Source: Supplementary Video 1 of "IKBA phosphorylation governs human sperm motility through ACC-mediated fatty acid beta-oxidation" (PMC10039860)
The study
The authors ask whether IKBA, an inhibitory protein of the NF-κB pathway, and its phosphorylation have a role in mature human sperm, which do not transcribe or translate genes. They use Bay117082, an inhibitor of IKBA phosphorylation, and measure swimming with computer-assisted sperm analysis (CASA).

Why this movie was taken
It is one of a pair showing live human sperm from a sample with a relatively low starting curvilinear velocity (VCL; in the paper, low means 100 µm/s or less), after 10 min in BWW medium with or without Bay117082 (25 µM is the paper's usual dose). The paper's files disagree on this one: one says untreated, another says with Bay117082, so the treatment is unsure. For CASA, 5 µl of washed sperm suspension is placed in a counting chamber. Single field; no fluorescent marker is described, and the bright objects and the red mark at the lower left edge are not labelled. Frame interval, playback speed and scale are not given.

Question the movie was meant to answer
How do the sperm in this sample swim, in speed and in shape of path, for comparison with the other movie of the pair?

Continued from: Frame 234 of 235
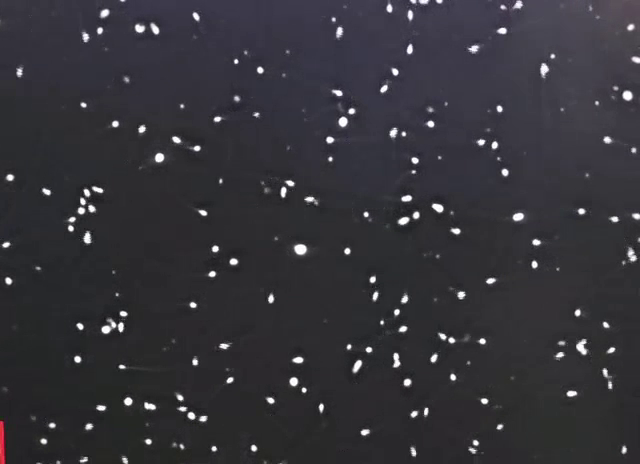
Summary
Each sperm turns ATP into thrust as dynein motors bend its flagellum. With no transcription or translation, it must set its beat through ions and existing proteins. At frame 1 the heads lie dispersed. By frame 27 some sperm swim progressively while neighbours hold their places, ruling out bulk flow as the cause. From frame 48 a graded range is clear: fast, nearly straight swimmers, slow creepers and stationary cells. Many creepers swing their heads as widely as the fast cells, so their flagella beat but turn less of that motion into advance, through waveform, energy supply or drag.

Frames 91–125 show sperm meeting head-on, bending around larger bodies and recovering their courses, which fits steric or hydrodynamic steering. Groups near the central round body loosen at frames 125–136, and the lower right group does so from frame 184. A pair travelling together there separates by frame 209. Fast swimmers persist at frame 234, with no obvious loss of motility. To the left of the tailed bright body, however, slow heads linger between two stationary bodies from about frame 184 to the end.

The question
The movie answers this partly. Path shape is the clearer half: fast swimmers run nearly straight or on gentle curves, with net distance about 97% of the path followed and a side-to-side head swing of only about 0.2 head length. No tight circling or thrashing is clear. Speed can only be ranked. Among track stretches of 24 frames, about 56% advance less than half a head length and about 16% more than five, typically eight to twelve; fast cells are probably undercounted because their tracks break more often.

In the other movie of the pair, the fast swimmers swing their heads about 0.6 head length and net distance falls to about 80% of the path. The sperm here therefore swim the straighter, less wobbling course. If Bay117082 widens the head swing, this would be the untreated sample, but that is an inference: the movies could also differ between preparations, and the labels disagree. Without scale or frame interval, and with frames repeated unevenly late on, I cannot give VCL or confirm the 100 µm/s limit.

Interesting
1. The sperm with the long visible tail creeps roughly two to three head lengths headfirst from frame 1 to 234, more than nearby stationary bodies drift. A weak beat or partial tether could explain this; passive drift is possible. Moderately sure. High-speed tail imaging, with a viability dye, would test it.

2. Some associations outlast the many brief contacts. An oval head stays beside the round body near the upper left from frame 1 to 234, the small lower-left group keeps stationary members, and slow heads collect left of the tailed bright body. This could be local adhesion, cells stuck to glass or weak thrust. The persistence is fairly sure, the cause unsure. Gentle flow and leukocyte staining would help.

3. Slow does not mean quiet. Creepers of one type wobble so much that their path is nearly twice their net progress, while others glide slowly on direct courses. This is clear in the tracks. The two types might differ in waveform and in energy supply respectively, which is a guess. A low average VCL might also reflect the proportion of stationary and slow cells. Calibrated per-cell tracking, paired with mitochondrial-potential or calcium imaging, could test both.

